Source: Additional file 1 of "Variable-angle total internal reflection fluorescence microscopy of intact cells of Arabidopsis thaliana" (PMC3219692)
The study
The authors analyse how laser light passes through the layers around an intact plant cell (glass, water film, cell wall), and film GFP-tagged proteins in living Arabidopsis seedlings at different angles of incidence.

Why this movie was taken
It shows one protein under one kind of illumination, variable-angle epifluorescence (VAEM, or pseudo-TIRFM), in which the laser enters the cell at slightly less than the critical angle and the lit depth varies across the field. The cells are hypocotyl epidermal cells of a 4-day-old seedling pressed gently between cover glasses. They express the blue-light receptor phototropin 1 fused to GFP (PHOT1-GFP) in the phot1-5 mutant. Grey level is GFP fluorescence; the 471 nm excitation laser is itself blue light. Single panel, no printed clock or scale bar. 300 images, 100 ms exposure, 50 ms stated interval between images, played at 60 fps; 1 pixel = 0.16 µm.

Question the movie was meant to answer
How is the PHOT1-GFP signal distributed in these cells under VAEM, and how, if at all, does it change over time?

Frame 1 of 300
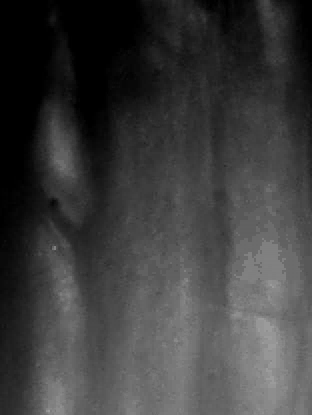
Phototropin 1 is the seedling's main sensor for bending toward blue light. It is a hydrophilic kinase with no membrane-spanning segment, and other work places it on the inner face of the plasma membrane in darkness [PMC4899458]. Blue light captured by the flavin of its LOV2 domain relieves repression of the kinase, which autophosphorylates [PMC5566536]; part of the receptor then leaves the membrane for the cytoplasm within minutes under strong blue light [PMC4899458]. Here the excitation laser is also the stimulus, so imaging activates the receptor while bleaching its GFP. A recording of only tens of seconds can catch bleaching, local mobility and perhaps the earliest redistribution.

At the start, PHOT1-GFP spreads as a nearly continuous, finely mottled sheet over the outer faces of long, parallel epidermal cells, as expected for a receptor distributed along the plasma membrane and the thin cytoplasm beneath it. In the left-hand file two tapering cells meet at an oblique dark gap, and the upper one holds a brighter spindle-shaped area. Darker seams run lengthwise, but the transverse end wall of the right-hand file continues faintly across one of them, so that seam is probably cell surface lying farther from the glass rather than a cell boundary. Few discrete puncta stand out. The spindle could be membrane closer to the glass or thicker cytoplasm; because lit depth varies across the field, brightness alone does not show receptor enrichment. The recording does not say which end faces the root, so 'upper' here means the spindle cell's end of the files and 'basal' the opposite end.

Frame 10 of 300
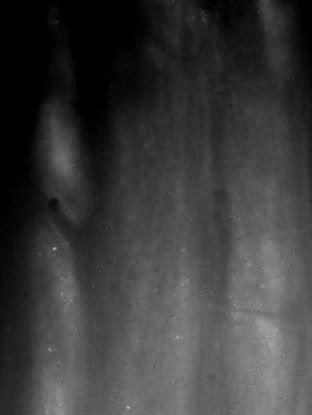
PHOT1-GFP keeps its broad, sheet-like distribution over roughly the first second of imaging, with no visible sign of receptor leaving for the cytoplasm, which is expected because that takes minutes in other work. Against this sheet, a few diffraction-sized puncta now stand out: below the oblique gap in the lower left-hand cell, low in the middle file, and briefly above the end wall in the right-hand file. The first two were already faintly present at the start and have held their positions, which argues against carriage by cytoplasmic streaming. They are probably anchored receptor clusters at the membrane, though tethered vesicles or autofluorescent wall specks remain possible. Their clearer appearance is not evidence of light-induced clustering, since heavy compression smoothed the opening frame.

The sheet has dimmed by about 2-3%, most clearly in the right-hand cells, probably from early bleaching. The end wall reads mainly as a dark line between the two right-hand cells, so the fluorescence along it probably belongs to the bordering membrane and cytoplasm.

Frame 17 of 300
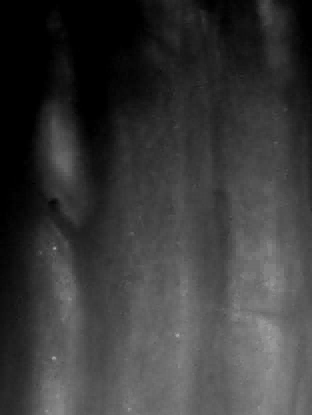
The lower left-hand cell moves one PHOT1-GFP punctum along its long axis while neighbouring puncta stay put. The basal spot in this cell barely shifts at first, then slides about 1.5 µm further basally and slightly sideways, and nearly stops again, all within about a second. The punctum just below the oblique gap in the same cell and the one low in the middle file hold position, so tissue drift cannot explain the movement.

There are therefore at least two behaviours. The stationary spots still fit anchored membrane clusters. The mobile one is more likely a vesicle or small organelle in the cortical cytoplasm, probably carried by myosin on actin, as stop-and-go organelle movement is in other plant cells. Whether it carries PHOT1 or is autofluorescent is unresolved.

The surrounding receptor sheet dims slightly further but shows no clear redistribution. The punctum above the end wall reappears near its earlier place, so its flicker need not mean real loss of signal.

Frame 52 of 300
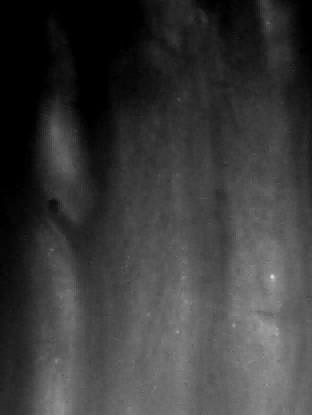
The cells add and lose PHOT1-GFP puncta at the lit surface within seconds. In the middle file, a bright punctum appears abruptly where none was visible, holds its position, then fades almost completely, while the fainter punctum below it persists. This argues against bleaching or a general focus shift as the sole cause. A vesicle moving into and out of the lit layer probably explains such a sudden arrival better than gradual cluster assembly, though fusion or endocytosis cannot be excluded.

In the right-hand file, the punctum above the end wall creeps away from that wall and ends brighter, probably coming closer to the membrane or gathering more fluorescent protein. Another becomes visible just below the wall. The lower left-hand cell's previously mobile punctum now stays almost in place, so movement and apparent anchoring can be phases of one particle.

The early dimming of the PHOT1-GFP sheet levels off rather than continuing, and parts of it brighten by a few percent. The spindle's upper half brightens slightly while its lower half dims, a local shift that bleaching would not produce. The sheet shows no clear release into the cytoplasm.

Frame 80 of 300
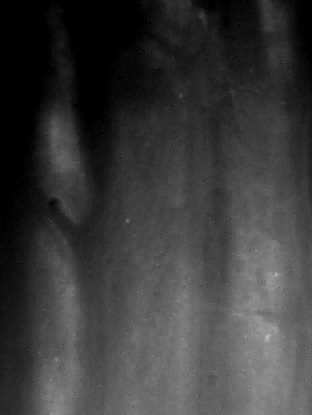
The cells keep exchanging PHOT1-GFP puncta at the lit surface within a few seconds, while the receptor sheet stays in place. In the right-hand file, the bright punctum above the end wall gains a diffuse tail and then dims. A second brightens just below the wall and stays there. The middle file loses its two lower puncta, and two new ones emerge higher up, one in line with the oblique gap and one near the file's upper end; both brighten without travelling. Opposite changes side by side point to local vesicle or organelle movement in depth, rather than bleaching or refocusing alone; the tail could be a spot spreading or a second particle beside it.

The punctum below the oblique gap has faded, so the stable anchoring I proposed is weaker: staying put does not mean permanence.

In the upper left-hand cell, the spindle changes outline, and the narrow tapering region above it brightens by about a third while the rest of the sheet changes by only a few percent. Bleaching cannot cause that gain; cytoplasm shifting along this cell or a local change in contact with the glass could. Neither shows receptor release from the membrane.

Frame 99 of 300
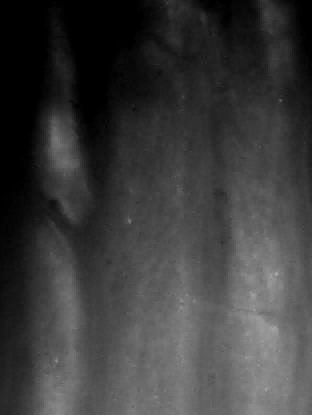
The middle-file cell handles PHOT1-GFP puncta on two timescales. Low in this file, the brightest punctum so far appears abruptly, shifts basally and slightly sideways as it dims, and disappears within about a second. That brevity suits a vesicle or organelle passing through the lit layer, although fusion followed by dispersal could look similar. Nearby, a punctum along the brighter longitudinal band stays close to its place much longer, though it fades and recovers among several faint specks. The puncta level with the oblique gap and near the file's upper end also persist, almost stationary.

In the right-hand file, the punctum above the end wall remains, but the one just below it spreads and fades, so it was less settled than I suggested. The basal punctum in the lower left-hand cell stays, consistent with a pause.

The largest change in the sheet is in the upper left-hand cell. Its narrow upper region brightens further, to nearly double its level of several seconds earlier, and the spindle follows about a second and a half later with a smaller gain, while most of the surrounding sheet stays within a few percent. A swelling of cytoplasm passing along the cell from narrow region to spindle probably explains that order; the cell surface moving closer to the glass is the alternative. It is not directed loss of PHOT1 from the membrane.

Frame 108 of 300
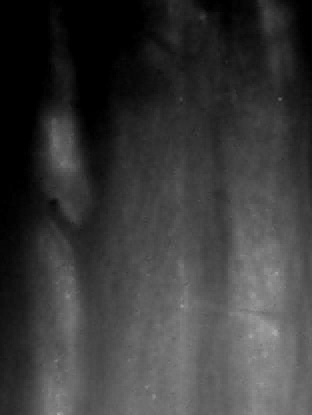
The cells continue to turn over PHOT1-GFP puncta within about a second, and single particles change behaviour. The middle-file punctum level with the oblique gap creeps slightly toward the upper end, dims, then vanishes. Having stayed nearly still for seconds, it was probably a paused vesicle or organelle that moved out of the lit layer, though fusion or endocytosis could also end a spot this way. Low in the same file, a new punctum appears and slides basally, beside one that stays put.

New puncta also emerge in the lower left-hand cell and just below the right-hand end wall, and then hold their places. The lower spot on the longitudinal band persists as its neighbours fade. Gains beside losses again fit local particle traffic better than bleaching or refocusing.

In the upper left-hand cell the narrow region loses about 30% of its brightness in little more than a second, undoing most of its recent gain, whereas the spindle falls only slightly. Such a quick local reversal fits a passing swelling of cytoplasm, or a brief change in contact with the glass, and not bleaching. The rest of the receptor sheet shows no redistribution.

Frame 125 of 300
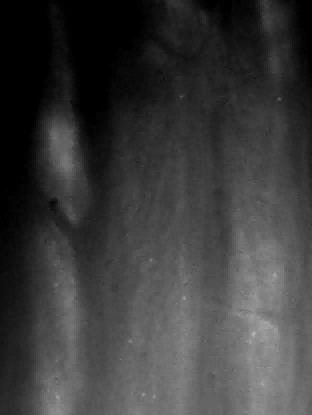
The cells still move individual PHOT1-GFP puncta independently while the receptor sheet keeps its distribution. Low in the middle file, one punctum creeps basally and sideways while its close neighbour stays put, continuing its earlier slide. The spot on the longitudinal band, nearly stationary until now, steps about 1 µm toward the upper end near the close of the interval. These opposite directions rule out tissue drift or one shared flow; probably each vesicle or organelle pauses and moves locally, perhaps on actin.

Below the oblique gap's level in the middle file, faint specks emerge and give way to one compact punctum. Specks converging or one particle rising into the lit layer would look alike, so this does not establish light-induced clustering. Below the right-hand end wall, one of two puncta disappears late while the other remains, again unlike uniform bleaching. In the upper left-hand cell the narrow region returns close to its original brightness while the lower spindle gains several percent, so its cytoplasm or surface contact is still shifting. No receptor release is visible.

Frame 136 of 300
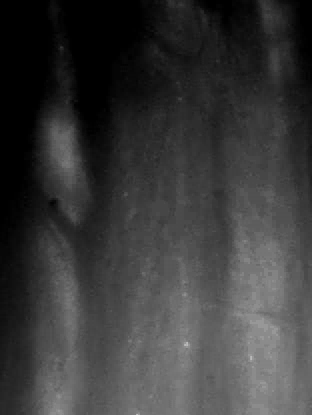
The cells send puncta of PHOT1-GFP signal basally while close neighbours stay put. Along the middle file's longitudinal band, a diffuse spot emerges, sharpens to become very bright and moves steadily basally at roughly 2 µm/s, then slows slightly; the older spot above it barely moves. Brightening during travel suits a vesicle or organelle approaching the membrane as it is carried, probably on actin, better than a fixed cluster assembling. Lower in this file, the earlier slider continues to the field's edge as its partner fades. In the narrow region of the upper left-hand cell, a faint spot also condenses and starts to move basally.

Below the right-hand end wall, one punctum dims while another further down, already faintly present, brightens, so this need not be one particle jumping. Below the oblique gap's level, a second speck reappears beside the compact one, weakening the idea that specks had converged.

Compression smooths the final frame, so the spot lost above the end wall may persist. The receptor sheet shows no clear release into the cytoplasm.

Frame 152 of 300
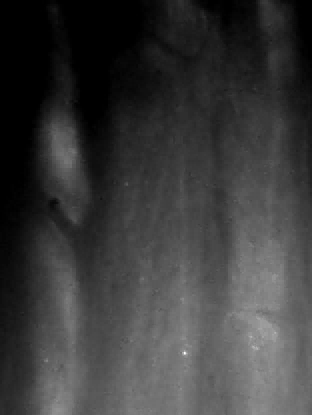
The cells move PHOT1-GFP puncta in both directions along the hypocotyl, often with a slow-down near the membrane. In the middle file, the very bright punctum creeps further basally, but in ever smaller steps, and it becomes sharp and bright as it slows. It is probably a vesicle or organelle coming close to the membrane and pausing; whether it docks cannot be seen. Level with the oblique gap, another punctum in this file moves the opposite way, toward the upper end, then stops. Opposite travel in one file fits cargo on separate actin tracks better than bulk streaming.

Below the right-hand end wall, the lower punctum edges toward that wall, elongates, compacts, then looks like several specks. Closely spaced particles explain this better than one stable cluster. Above the spindle, the spot in the narrow region runs basally for several micrometres at about 2.4 µm/s and fades as it reaches brighter cytoplasm. That speed lies in the range of 1-9 µm/s reported for myosin-driven puncta in tobacco leaf cells [PMC8514473], so this one is very probably motor-driven cargo.

The receptor sheet shows no visible release; these puncta are a small fraction of its signal.

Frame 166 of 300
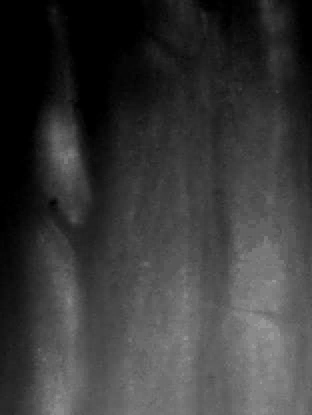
The middle-file cell reverses its brightest punctum of PHOT1-GFP signal, then sends it off faster. After creeping basally and slowing, the spot turns and edges toward the upper end while staying sharp and bright. It then makes a much longer step the same way and drops to a faint spot in the process, still visible where it stops. Its pause was therefore temporary, which argues against lasting docking. A vesicle or organelle that switches actin track or motor engagement while moving deeper, toward the edge of the lit layer, probably explains this best; dimming along with the run makes bleaching in place unlikely. Turnaround of organelles on actin bundles is known from root hairs [PMC3953408].

The other punctum in this file, level with the oblique gap, fades after its stop. In the right-hand file, a punctum emerges well above the end wall and edges basally, while the group below the wall thins until one compact spot dominates. The faint spot higher on the longitudinal band stays put.

The receptor sheet still shows no clear release into the cytoplasm.

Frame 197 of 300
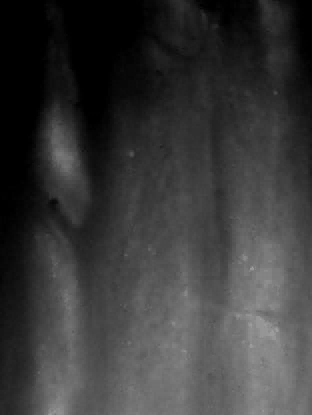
The cells bring new PHOT1-GFP puncta to the lit surface at several sites, and most of these then hold position while the receptor sheet stays put. In the right-hand file, faint specks above the end wall give way to a bright punctum, which stays nearly still, then dims and broadens as a second spot appears just basal to it. A particle dividing or another arriving beside it would look alike. Two more puncta stay fixed, one below that wall and one high in the same file.

In the middle file, beside the spindle, a faint spot brightens and shifts only slightly. This probably reflects a vesicle or organelle approaching the membrane and pausing, though cluster growth remains possible.

Low on the longitudinal band, the punctum that had reversed and dimmed stays visible as a faint spot for about two seconds, drifts about 1 µm back basally and then fades, as expected for cargo hovering at the edge of the lit layer. The near-simultaneous loss of spots midway is compression. No receptor release is apparent.

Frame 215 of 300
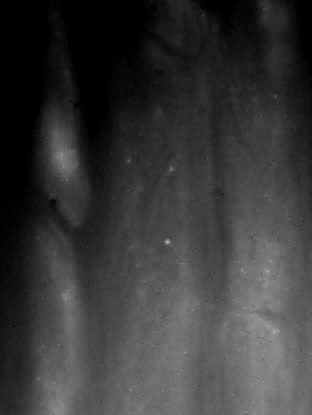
The cells keep supplying PHOT1-GFP puncta to the lit layer at separate sites, and most wax and wane without travelling far. In the middle file, one punctum emerges near the level of the spindle and holds its place. Late on, a second appears well basal to it and brightens abruptly to become the brightest here, with only a slight sideways step. Rapid brightening almost in place suits a vesicle or organelle rising toward the membrane; growth of a cluster this fast is less likely, but not excluded. The older punctum beside the spindle fades, and a spot is later visible slightly basal to its place, either the same particle or a neighbour.

Above the right-hand end wall, one bright punctum fades as another just basal to it brightens, holds, and fades in turn. Their overlap points to two particles rather than one moving. The punctum below this wall disappears, so its fixed position was only a pause.

The receptor sheet shows no visible release.

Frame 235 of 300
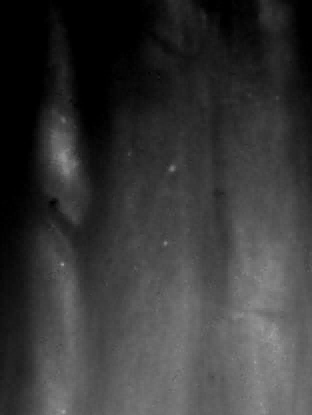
The middle-file cell holds two puncta of PHOT1-GFP signal almost still while their brightness changes in opposite directions. The basal one, whose abrupt arrival I noted, loses most of its brightness within one to two seconds but stays in place as a small, dim spot. The one level with the spindle brightens and broadens. Bleaching cannot explain that gain, so small movements in depth by paused vesicles or organelles remain the likeliest cause, although material joining or leaving a fixed cluster would look similar. The fainter spot beside the spindle fades.

In the upper left-hand cell, a punctum emerges near the upper end of the spindle, brightens and stays put; later another appears abruptly below the oblique gap, in the lower cell. Above the right-hand end wall, the last bright punctum is lost.

The upper left-hand cell also brightens again as a whole: its narrow region gains about 40% and the spindle a few percent, while the rest of the sheet dims by about 1-2%. This repeats the earlier rise in the same place, so cytoplasm shifting along that cell, or its surface moving toward the glass, is again likelier than any receptor response. The rest of the receptor sheet shows no clear release.

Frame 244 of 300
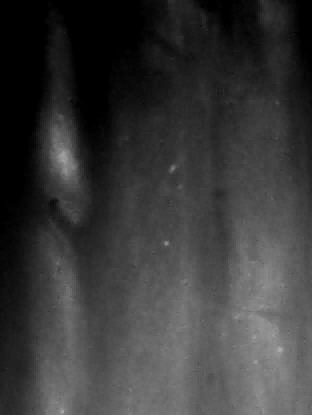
The middle-file cell restores brightness to the basal punctum that I described as dimming, without moving it appreciably. This PHOT1-GFP spot sharpens over a few frames and then holds, so its dimming was reversible. Bleaching cannot explain the recovery; a paused vesicle or organelle bobbing in depth is the likeliest cause, though material rejoining a fixed cluster remains possible.

Beside the elongating but stationary punctum level with the spindle, a faint speck emerges, moves basally, brightens and slows, then dims. It could be a second particle or one that separated from its neighbour; the frames do not resolve this.

Below the oblique gap, the recently arrived punctum creeps sideways and fades, while the spot near the spindle's upper end also dims. Below the right-hand end wall, a compact punctum sharpens within a brighter patch. These opposite local changes again fit independent particle traffic.

In the upper left-hand cell the brightening spreads into the spindle, whose lower half gains about 10% in little more than a second, after the narrow region had already risen. That order repeats the first rise and again suggests cytoplasm passing along the cell. The rest of the sheet shows no visible release into the cytoplasm.

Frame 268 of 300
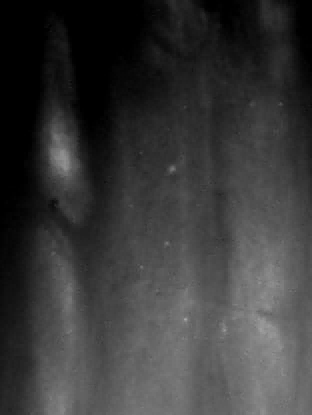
The middle-file cell keeps two PHOT1-GFP puncta paused for the whole interval while other sites turn over around them. The punctum level with the spindle rounds up without travelling and loses its companion speck early; the basal one holds, then dims late, so the brightness it regained was temporary.

The right-hand file loses the group below the end wall piecemeal; spots reappear briefly near earlier sites and fade again. Late on, a bright punctum emerges on the longitudinal band, and an elongated one, preceded by faint specks, brightens in the dark seam beside that wall. Vesicles or organelles rising repeatedly into the lit layer probably explain this, though reused membrane sites are possible. High in the right-hand file, one punctum stays and another appears beside it.

In the upper left-hand cell the narrow region peaks and starts to dim while the lower spindle stays bright, so the spindle again lags behind it. The receptor sheet shows no clear release.

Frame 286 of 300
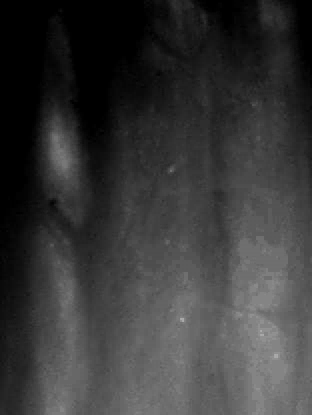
The cells split PHOT1-GFP puncta into a lasting and a fleeting class, even at neighbouring sites. On the longitudinal band, the punctum that had just emerged stays bright and nearly fixed throughout, so its arrival led to a pause. The elongated spot in the dark seam beside it instead dims, barely shifts, and vanishes early, as expected for a vesicle or organelle briefly crossing the lit layer. A third spot, where the end wall's faint line meets the band, brightens for a moment and fades.

Below the right-hand end wall, a faint punctum near the cell's far edge holds its place. A brighter one ends slightly basal to it; this could be the same particle moving or a neighbour surfacing. Specks also emerge nearer the wall.

The punctum level with the spindle dims late. In the upper left-hand cell the narrow region loses about a quarter of its signal and the lower spindle about 15%, while most of the sheet changes by no more than 1%. Dimming confined to this cell is not bleaching; it reverses the cell's recent gain, as retreating cytoplasm or loosening contact with the glass would. The receptor sheet shows no clear release into the cytoplasm.

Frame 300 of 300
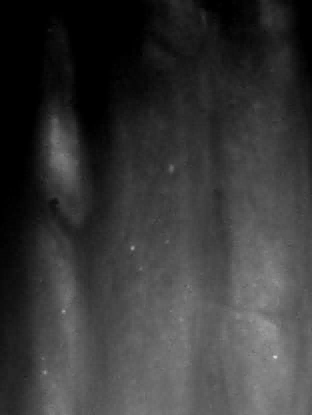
The cells end the recording as they ran through it, with PHOT1-GFP puncta arriving, pausing and fading independently over a persistent receptor sheet. The punctum on the longitudinal band dims in place to a faint spot, while the one far below the right-hand end wall stays bright and nearly fixed, so its arrival led to a pause. Below the oblique boundary, one punctum brightens without moving; nearer the base, another emerges, creeps basally and stops. The middle file gains a bright punctum abruptly in the last frames, probably a vesicle or organelle entering the lit layer.

The punctum level with the spindle rounds up and brightens again, so bleaching alone does not explain the late dimming I noted.

Despite continuous blue excitation, no clear receptor release appears. That does not exclude it: the recording is short, and VAEM hardly separates membrane from the thin cytoplasm beneath. Whether the puncta carry PHOT1 also remains unresolved.

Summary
Phototropin 1 is a blue-light receptor kinase attached to the inner face of the plasma membrane. The excitation laser therefore also activates it. Taking exposure plus interval as 150 ms per image, the movie lasts about 45 s.

Throughout, the epidermal cells keep PHOT1-GFP in a nearly continuous, finely mottled sheet over their outer faces. Most of the sheet loses only about 5-10% over the movie, much of it in the first 3-4 s, consistent with limited bleaching. Sparse puncta turn over against it, some within a second, others held in place for more than 10 s. By about 2.5 s one slides along its cell while neighbours stay put. Between about 19 and 28 s, a bright punctum in the middle file moves basally, slows, reverses, dims and fades. From about 32 s, two puncta in this file hold position while their brightness rises and falls. New puncta still arrive at the end. These are probably vesicles or organelles moving through the lit layer, perhaps on actin.

The largest change in the sheet is local and reversible. The narrow region of the upper left-hand cell nearly doubles in brightness twice, at about 11-16 s and 33-42 s, and the spindle below it brightens by 10-20% about 1.5 s later each time. No clear receptor release into the cytoplasm appears.

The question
The movie answers it partly. PHOT1-GFP is distributed mainly as a broad sheet along the cell surface, uneven between cells and regions, with few discrete puncta (frames 1, 80 and 300). Over time most of the sheet keeps its distribution, one cell brightens and recovers twice (frames 70-110 and 215-285), and the puncta change. Frames 125-166 show travel and reversal.

Companion movies help to place this. Under the same VAEM illumination, a clathrin light chain fusion shows many discrete spots, so the sheet is not simply what VAEM does to every protein. Under true TIRFM, PHOT1-GFP shows many fine spots over a weaker sheet and loses about four-fifths of its signal in 300 images. VAEM may therefore hide fine membrane spots beneath light from deeper cytoplasm, or be replenished from it.

VAEM hardly separates membrane from the cytoplasm just beneath it, and lit depth varies, so brighter areas are not proof of enrichment. In other work release takes minutes [PMC4899458], so 45 s could miss it. Without a dark or non-GFP control, neither light dependence nor PHOT1 in the puncta can be shown. Compression hides the finest texture.

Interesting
1. One punctum in the middle file reverses direction, others travel opposite ways, and one in the upper left-hand cell runs at about 2.4 µm/s (frames 125-166). That speed is within the range of myosin-associated puncta in tobacco leaf cells [PMC8514473]. I am confident of the movement, but not of the mechanism. Latrunculin B with an actin marker, or myosin XI mutants, would test it.

2. Some puncta stay in place for seconds while dimming and recovering (frames 215-300). They could be tethered vesicles bobbing in depth, or fixed membrane sites exchanging material. I am fairly sure the dimming is reversible, but unsure of the cause. Two-angle imaging would detect depth changes; clathrin and endosome markers, plus non-GFP phot1-5 seedlings, would identify the puncta.

3. The upper left-hand cell brightens twice in the same order, narrow region before spindle. A swelling of streaming cytoplasm would explain the order; the cell surface pressing closer to the glass would explain the place. I am sure of the change and fairly sure of the order. Co-imaging free cytosolic red protein and a membrane dye would separate them.

4. The sheet persists despite continuous blue excitation. Release may simply be slower than 45 s, or masked in the thin cytoplasm. I am moderately sure no large rapid loss occurs. Red-tagged PHOT1, imaged without blue light before and after a blue pulse and compared with LOV-dead and kinase-dead forms, would test this.

